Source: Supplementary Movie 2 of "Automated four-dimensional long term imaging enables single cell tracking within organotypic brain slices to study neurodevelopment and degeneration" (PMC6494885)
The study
The authors build an automated spinning-disc confocal microscope with a robotic arm and incubator, and 3D-printed culture inserts, to return repeatedly to the same cells in living brain slices from mouse and human tissue. They use it to study development and neurodegeneration.

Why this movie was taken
It belongs to the description of long-term imaging in mouse hippocampal slices, kept at an air-medium interface. The slices come from pups about 7-10 days old. A gene gun delivers an EGFP plasmid to scattered cells, mostly neurons; EGFP fills the cell and shows its shape (here pale on dark). The rest of the tissue is unlabelled. Single panel; each frame is a maximum projection of a z-stack. The printed clock runs from 0 to 455 h 41 min, with about 21 distinct images, so roughly one per day. Scale bar 100 µm. The match to this movie rests on caption and file order; the frames do not name the tissue, and the label and genotype are inferred from the text.

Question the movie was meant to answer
What happens to the shape, position and fluorescence of individual labelled neurons in a slice when the same field is imaged repeatedly over a long period?

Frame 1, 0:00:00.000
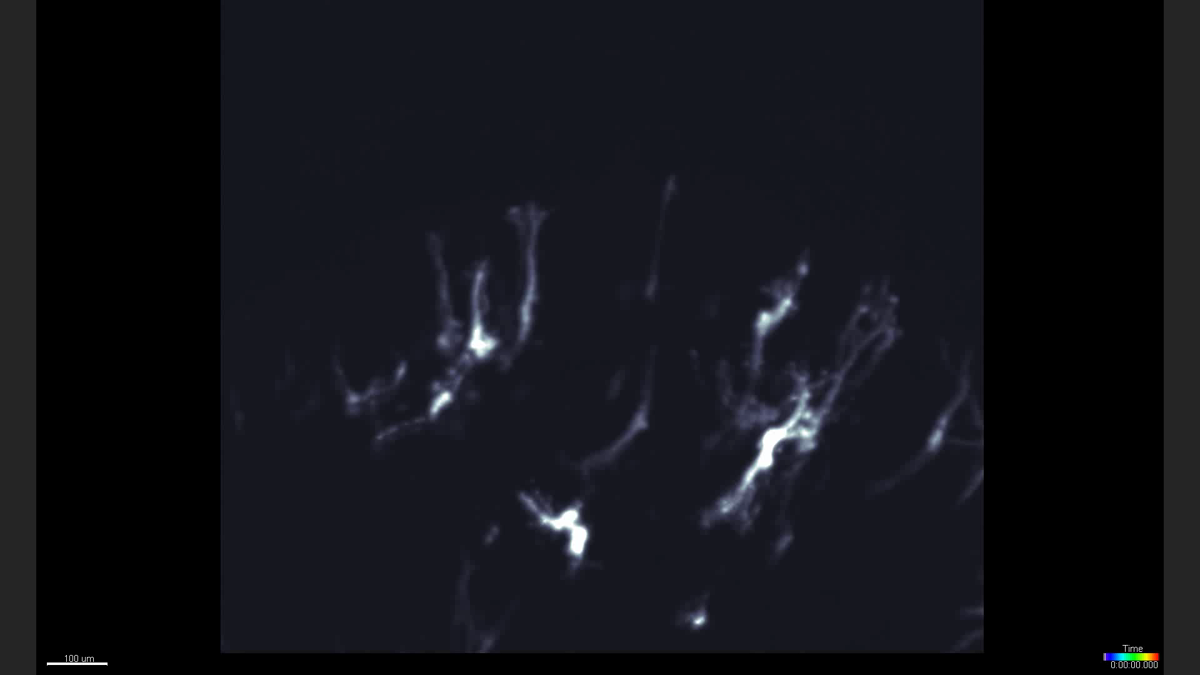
This is a hippocampal slice from a young mouse pup, kept alive at an air-medium interface so that medium feeds it from below while it takes up oxygen from above. Its neurons sit in a dense, unlabelled network of other neurons, glia and fibres. The gene gun has put EGFP plasmid into only a few cells. Each makes its own EGFP, which diffuses through the cytoplasm and reveals the soma and larger dendrites. Brightness therefore reports how much plasmid a cell received and how actively and intactly it makes and holds the protein, as well as its depth in the slice.

At the start, roughly a dozen cells are expressing, very unevenly: a few somata are saturated while neighbours are faint. Many send processes along a shared axis, some ending in forked tufts, as expected if the hippocampal layering has survived slicing. The brightest cell on the right, with branches leaving opposite ends of its soma and spanning over 300 µm, is probably a pyramidal neuron with apical and basal dendrites; its overlap with neighbours makes this tentative. Spines and thin axons are not resolved.

The movie will test whether these same cells keep their arbors, position and EGFP for 19 days, as the slice matures, probably flattens and recovers from cutting. One frame cannot separate healthy cells from injured ones.

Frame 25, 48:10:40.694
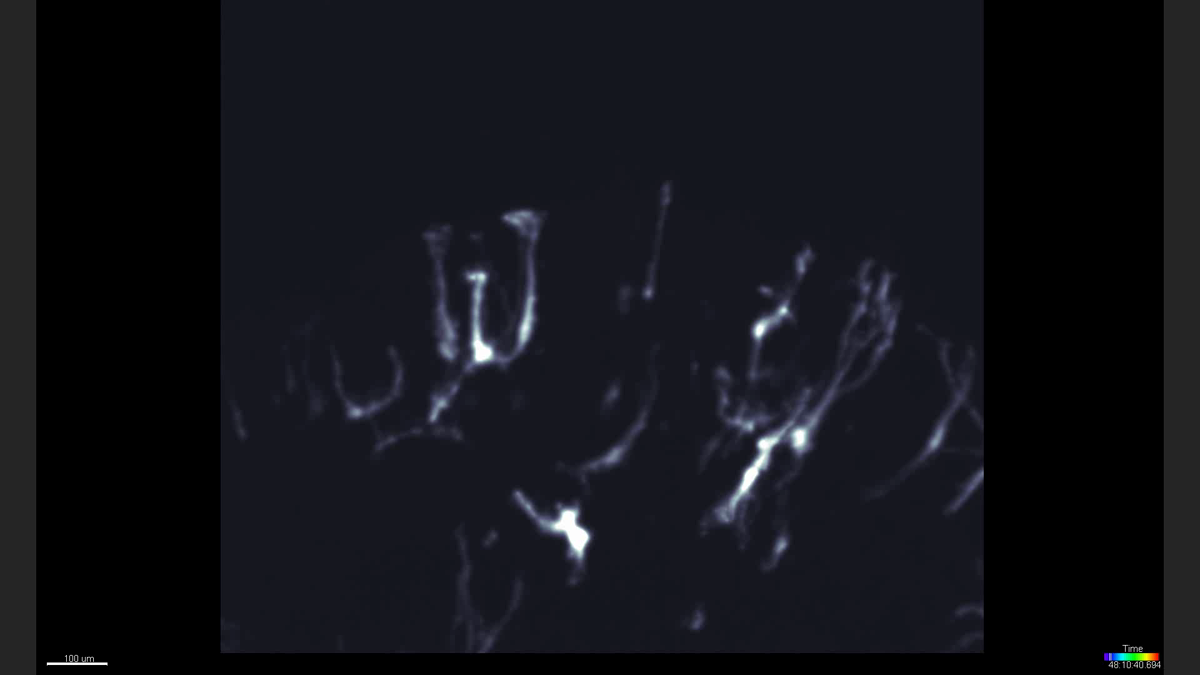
Over two days the same neurons can be followed in the tissue with their main processes, but EGFP shifts among and within them. In the left group, distal dendrites and their end tufts become brighter and more continuous, and a curved process at the base of its right-hand neuron now shows clearly. The neighbouring soma below this group and the small cell near the lower edge fade. These changes are under way at 24 h and most of them are larger between 24 and 48 h.

The central curved neuron changes most in layout. Its brightest swelling lies at a bend near the ascending dendrite at the start, EGFP is spread evenly along the shaft at 24 h, and by 48 h a new, brighter swelling sits about 70 µm farther from the dendritic tip. The soma may have slid along its process, or EGFP may have collected in a soma that was dim before. In another movie from this study, soma-like swellings also shift along their processes.

Elsewhere EGFP is probably still filling fine branches in some cells while others lose expression or are unwell. Slice thinning, which reduces scatter, could also sharpen processes, so new growth is not established.

The bright structure on the right now shows a second, separate soma-like swelling, so my earlier reading of it as one pyramidal neuron probably merged at least two cells.

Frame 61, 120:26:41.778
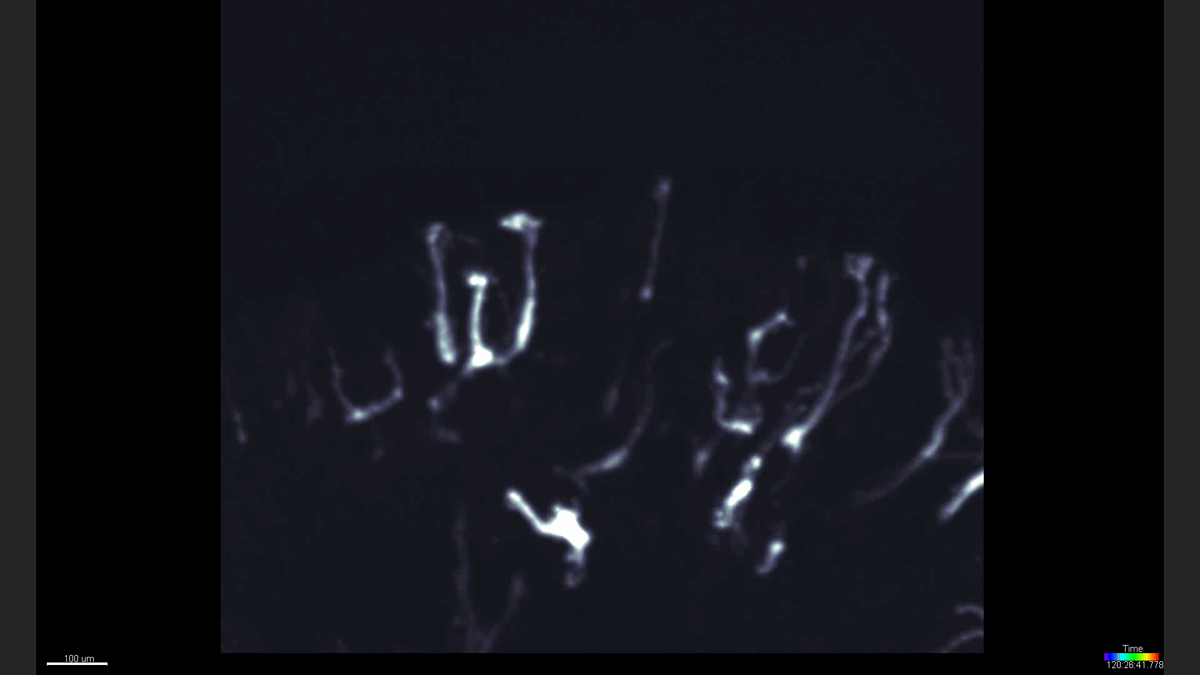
One neuron of the right-hand pair is now drawing its EGFP back out of its upper dendrite while its neighbour keeps its own, so the trouble is in single cells and not the whole slice. At 72 h the dendrite is thinner but plainly continuous. By 96 h the bright cytoplasm has withdrawn into a bead and a short swollen segment nearer the lower processes. The dendrite beyond has lost roughly nine tenths of its 48 h signal by 120 h, yet a very faint thread still marks its path, so it has thinned or emptied and complete severance is not shown. Its neighbour, with its soma alongside, keeps a long dendrite and tuft, confirming that these are two cells. A local change beside a stable process argues against a focus shift.

In young hippocampal and cortical neurons, beading follows excessive glutamate receptor activation, with high calcium in the beads [PMC12502544]; here the cause, perhaps slicing, gene-gun injury or heavy EGFP load, is a guess. The curved dendrite above is also dimming from its far end. The small cell near the lower edge is only a trace at 72 h and gone by 96 h, and the process below the left group dims and fragments by 96 h. That could be EGFP loss instead of death. The left group's upright dendrites brighten in place, without clear lengthening.

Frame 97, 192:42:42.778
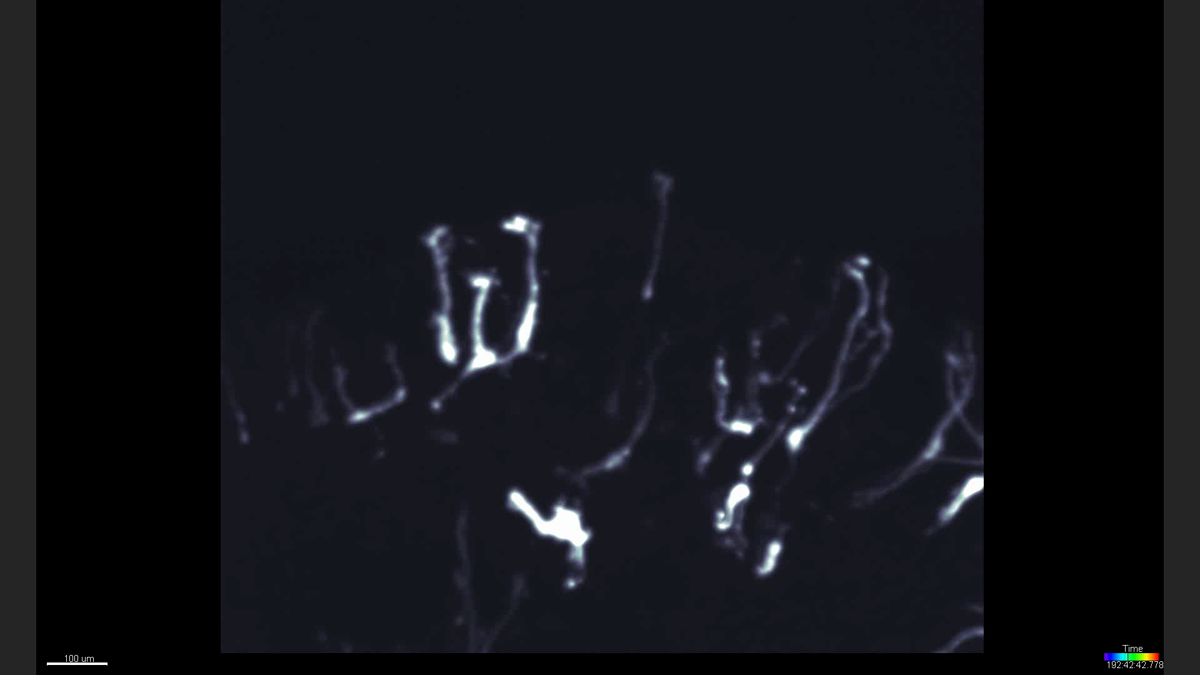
The injured right-hand neuron's upper dendrite has stopped fading and shows again as a thin, beaded process along the same path. The faint thread is at its weakest around 120–168 h; by 168 h it is narrower and better defined, and by 192 h it runs from the bead past the neighbour's soma and ends in bright puncta. Dim spots lie near those puncta from 96 h onward. A thinned remnant that survived and is regaining EGFP therefore fits better than a new branch, although a process from another cell crossing here remains possible. Its beads could mean continuing damage, so recovery is not shown.

Just above, the curved dendrite goes the other way. It is still continuous at 144 h though clearly dimmer than at 72 h, loses about half of its remaining peak brightness by 168 h, and is reduced to faint patches by 192 h, while the upright process of the compact bright body beside it persists. Loss is still local, probably degeneration, though falling EGFP could contribute. The left group keeps its arbors and positions and its outer neurons still brighten, showing that the slice supports stable neurons after eight days.

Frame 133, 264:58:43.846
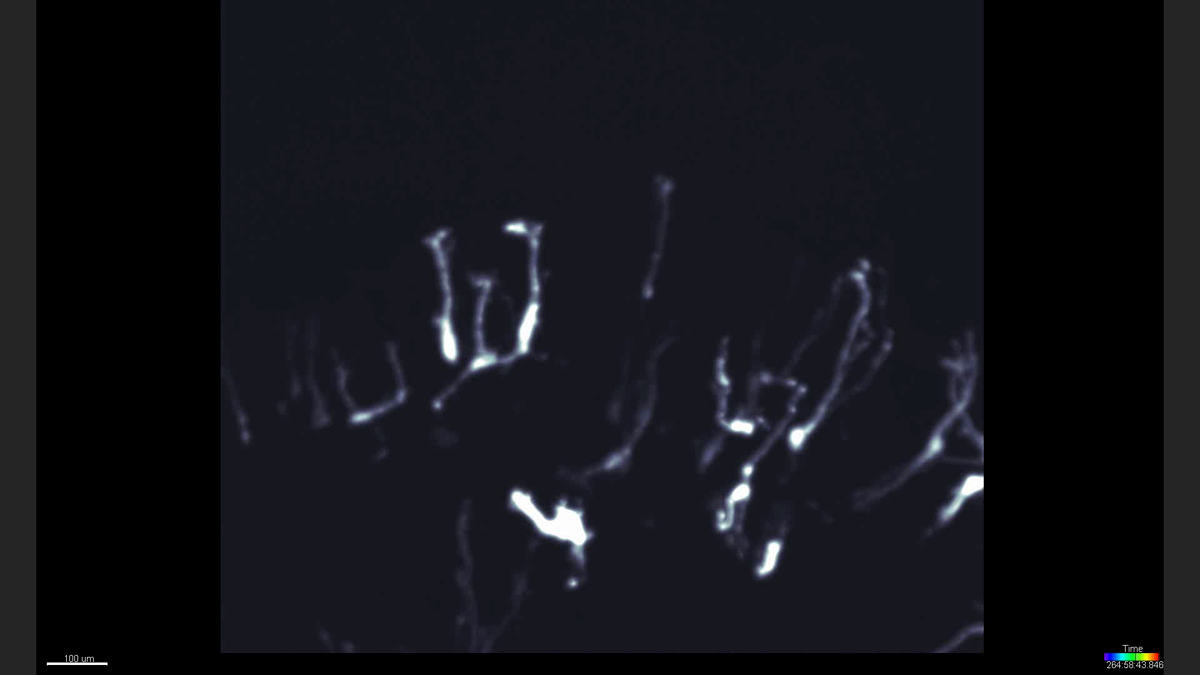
The slice has entered a slower phase: from 8 to 11 days most neurons hold their position and main dendrites, and much of the change is now in how much EGFP each contains. In the left group, the middle neuron's tuft dims by 240 h, and its soma and dendrite are clearly dimmer by 264 h, while the somata on either side stay bright. Its dendrite remains continuous, without the beading and breakage seen earlier on the right, so falling expression, perhaps from plasmid silencing or loss, is more likely than degeneration; early ill health is not excluded.

The thin process above the injured right-hand neuron persists for three days. Its far end now joins a more continuous angled link, and a fine ascending thread beyond is easier to follow. That persistence favours a surviving or regrown branch over debris, though its owner is still uncertain. Next to it, the remnants of the curved dendrite fade further, as does a side branch of the long dendrite.

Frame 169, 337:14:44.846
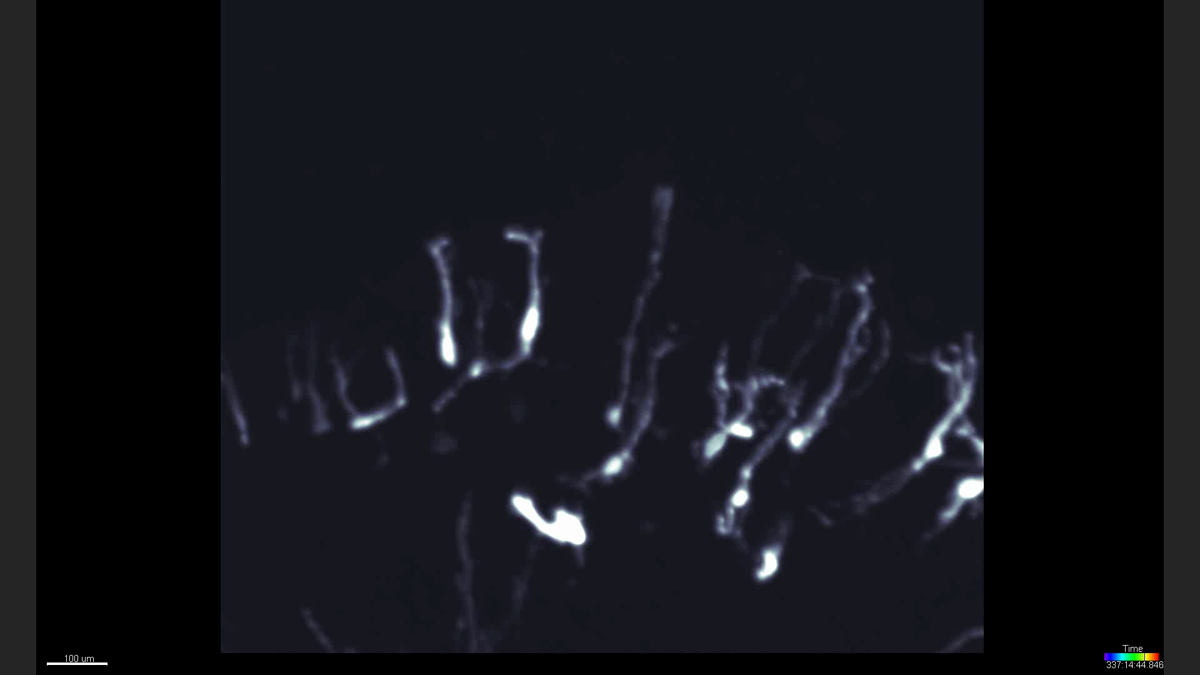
Several central and right-hand neurons now contain more visible EGFP, after a quiet day to 289 h. The central soma had been only a dim, isolated spot since the first day, with a barely traceable dendrite in recent days. By 313 h its ascending dendrite fills the gap to a distal segment that had looked isolated. By 337 h this soma, its curved neighbour below, a third cell whose soma lies beside the compact bright body, and the upper neuron at the right edge are all much brighter. Faintness can therefore hide an intact neuron. Probably these cells raised expression, or slice thinning brought them into clearer view; simple outgrowth would not explain a gap filling between soma and tuft.

The third cell's dendrite brightens with its soma and appears to reach the angled link, weakening the case that the link belongs to the injured neuron. That neuron's own thin upper dendrite also begins to brighten. Meanwhile, the left group's middle neuron keeps dimming, and the saturated lower cell loses its descending process, so a uniform optical gain is unlikely. Some dendritic tips, most clearly the left group's right-hand one, lie 10–20 µm closer to their somata, perhaps through tissue deformation and not retraction.

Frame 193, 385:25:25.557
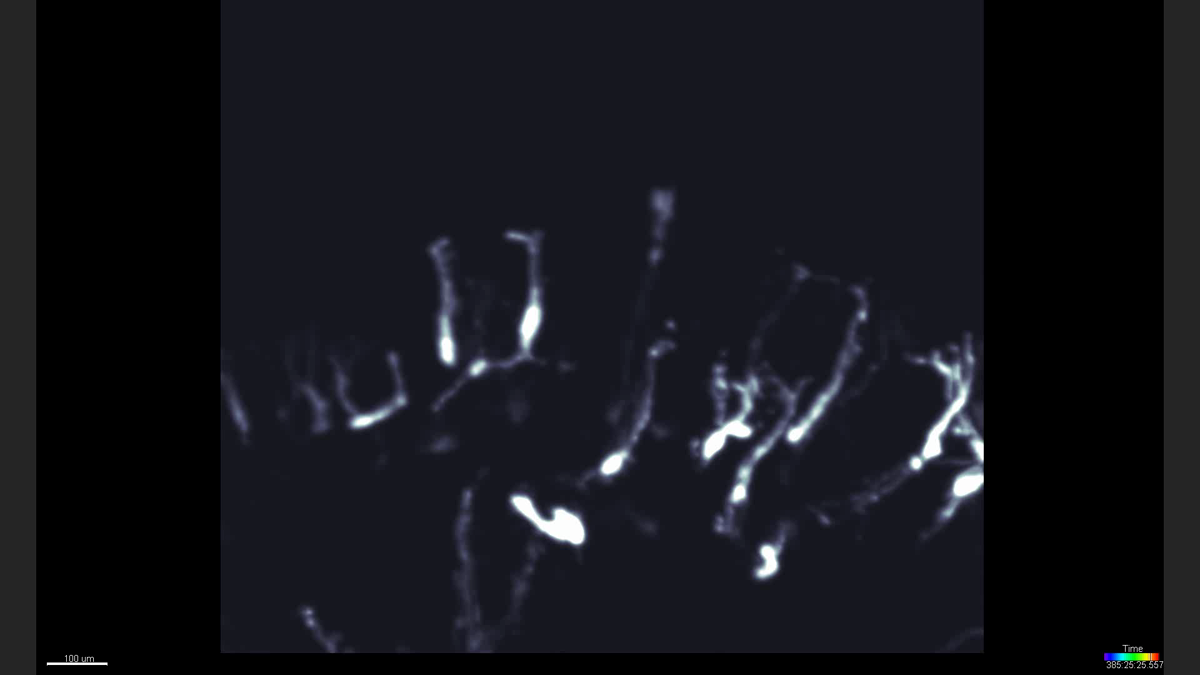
Three neurons reach their brightest state of the movie while a fourth disappears, so neighbouring cells are diverging. The central curved neuron, the third cell beside the compact body and the upper right-edge neuron brighten until their somata saturate at 361–385 h. The right-edge neuron has a round swelling on its lower process, already forming at 337 h, so brightness here need not mean health; EGFP may be concentrating in swelling or stressed cytoplasm.

The central neuron that came into view at 313 h fades again. Its soma and lower dendrite dim together, to about half by 361 h and about a quarter by 385 h, below a distal segment and tuft that brighten. Silencing of the plasmid alone should dim a connected cytoplasm more evenly. The soma may have died or leaked EGFP while the distal dendrite stayed sealed, tissue deformation may have carried it out of the imaged depth, or the tuft may belong to another cell.

The injured right-hand neuron's upper dendrite roughly doubles in brightness and is now continuous from its old body to a fork, so it has refilled or thickened along its surviving path. The third cell's dendrite brightens too, while the angled link dims. The thin side branches of the long dendrite stay faint, and its tip dims by 385 h although its shaft brightens. The left group's outer neurons keep their positions and main dendrites after sixteen days.

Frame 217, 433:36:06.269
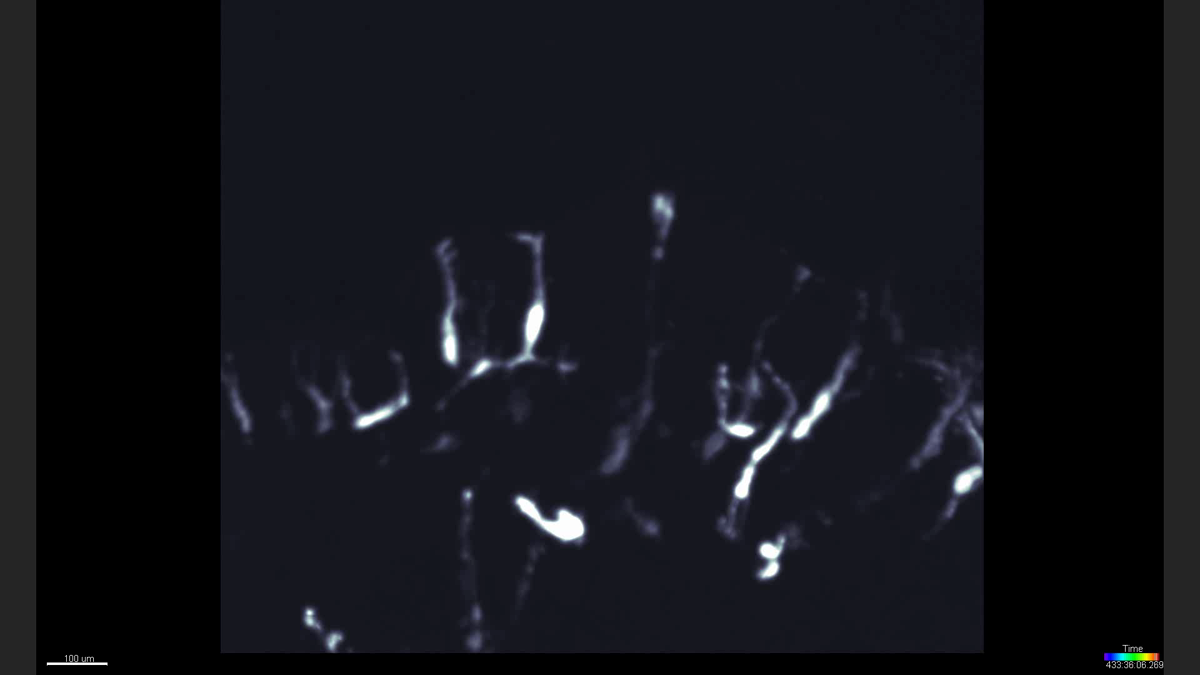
The later loss of labelled neurons is spreading, and it strikes the cells that had just become brightest. The central curved neuron keeps only a dim outline of its soma and dendrite. The upper right-edge neuron, with its swollen lower process, and the third cell beside the compact body fade similarly, while the compact body itself persists. Saturated somata falling this far within 48 h suggests EGFP leaking from dying cells, although silencing with protein turnover, or movement out of focus, remains possible. In another movie from this study, neurons likewise brighten and swell and are then almost gone at the next time points.

The injured right-hand neuron goes the other way, its upper dendrite now bright and thick as far as the fork, and the left group's outer neurons keep their arbors, so neither bleaching nor whole-slice failure fits. The long dendrite loses more of its tip while its base becomes unevenly swollen, probably degenerating from the tip inward. Below, a lobed bright body separates into rounded parts, perhaps fragmenting. The long process beneath the left group becomes bright and beaded at about 410 h and then dims.

The central tuft brightens, and a faint thread now seems to link it to the curved neuron's dendrite, so my sealed-off dendrite explanation is less secure.

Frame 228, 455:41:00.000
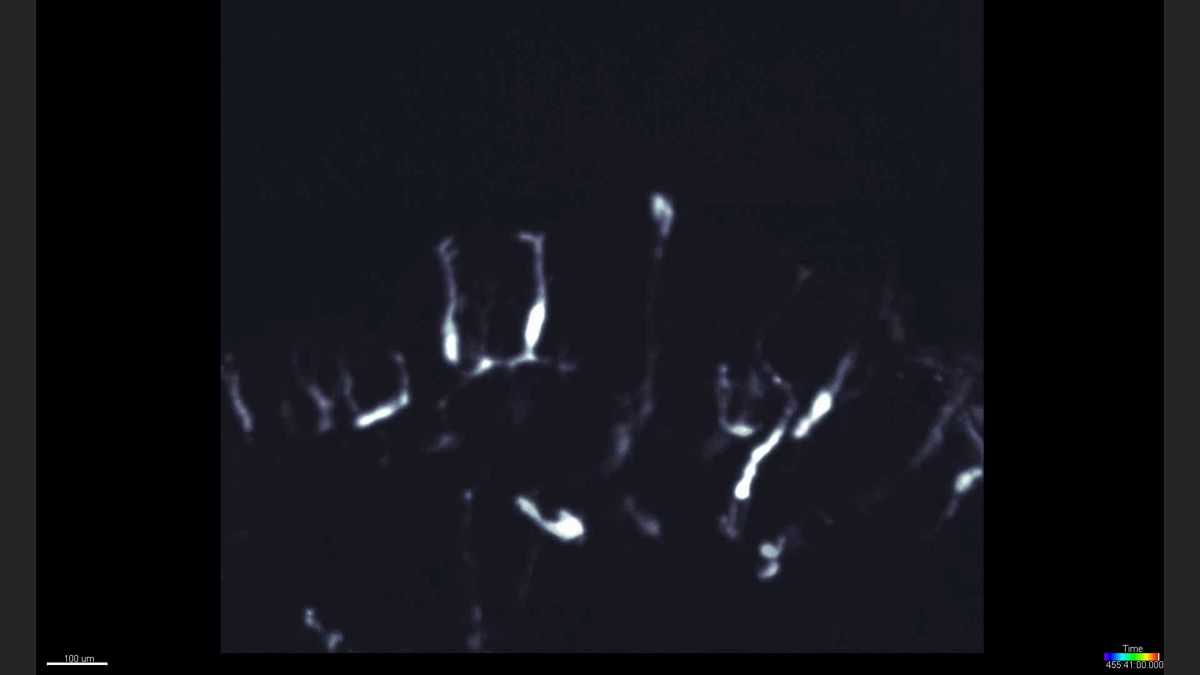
EGFP falls in many neurons in this last day, but not in all, so the loss belongs to particular cells. The central curved neuron's soma shrinks to a smaller, dimmer patch and the third cell's soma almost vanishes, continuing their likely death or leakage. The compact body, the lobed body and the right-edge neurons dim too. The long process beneath the left group loses most of its signal and is left as separate spots. Yet two unsaturated neurons at the far left barely change, the left group's tufts hold, and the central tuft becomes brighter still. A general drop in imaging or expression would have lowered these as well, so a large common component is unlikely. The lobed body has not separated further, which weakens my fragmentation reading.

The injured right-hand neuron's body and upper dendrite stay bright, yet its distal branches thin and one shows a bright bead, possibly early degeneration. The long dendrite loses its faint tip while its swollen base persists. The thread from the central tuft persists faintly, supporting a link.

After 19 days the left group's two outer neurons keep their places and main dendrites, so this slice supports long-term survival, but unevenly.

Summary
The slice keeps hippocampal neurons alive in their own tissue while plasmid-made EGFP fills a scattered few. Their visibility depends on expression, membrane integrity, depth and light scatter. Over the first two days, the left group's dendrites fill in and the central curved neuron's brightest swelling shifts about 70 µm along its process. By 96–120 h, one right-hand neuron's upper dendrite has emptied to a faint thread beyond a bead, while its neighbour keeps a long dendrite. By 192 h the thread is a clear beaded process, whereas a nearby curved dendrite is lost. From 240 h the left group's middle neuron dims without beading. From 313 h several central and right-hand neurons brighten. The central soma fades again by 385 h; three others saturate at 361–385 h and then fade by 434 h. Over the same days the injured neuron's dendrite becomes thick and bright. By 455 h the long dendrite has shortened to a swollen base, and many cells dim. The left group's outer two neurons, and neurons further left that brighten over the movie, keep their somata and main dendrites throughout.

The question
Individual neurons follow separate courses. Some hold their shape and place for 19 days (left group's outer pair, 0 to 455 h). Others lose dendrites beside intact neighbours (curved dendrite, 192 h; long dendrite, 385 and 455 h). One dendrite nearly disappears and returns along its path (120, 192 and 455 h). EGFP rises in some cells and falls in others, even in the last day, so fluorescence does not simply decline with time. Brightness is not a sign of health: three neurons peak a day or two before fading, as do neurons in another movie of this study. Most somata that can be followed shift by less than about 50 µm. The movie answers clearly that the same neurons can be followed, but only partly what became of those that vanished. Death, leakage, silencing and loss from the imaged depth look alike, saturation hides changes in bright somata, and this is one field.

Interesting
First, the injured right-hand neuron's dendrite loses most of its EGFP by 120 h, keeps a faint thread on every later day, and is thick and bright again by 433 h. Its body and lower processes can be traced throughout, so this is probably refilling or thickening of a surviving dendrite. Confidence is moderate, since cells overlap there. Multicolour labelling and hourly z-stacks would test identity and separate regrowth from refilling.

Second, the central neuron's soma and lower dendrite fade together by 385 h while its distal segment and tuft brighten. A sealed-off dendrite could survive briefly, or the tuft may belong to the curved neuron, which a faint thread suggests. Confidence is low. Photobleaching the tuft and watching for refilling, with a death dye, would test this.

Third, between 48 and 455 h the tips of the left group's outer two neurons come to lie roughly 20–35 µm nearer somata that barely move, and the central tuft shifts about 20 µm the same way. This shared shift suggests tissue contraction or flattening more than separate retraction, although fading tips could add to it. Confidence is low to moderate. Embedded beads and three-dimensional tracing would distinguish them.

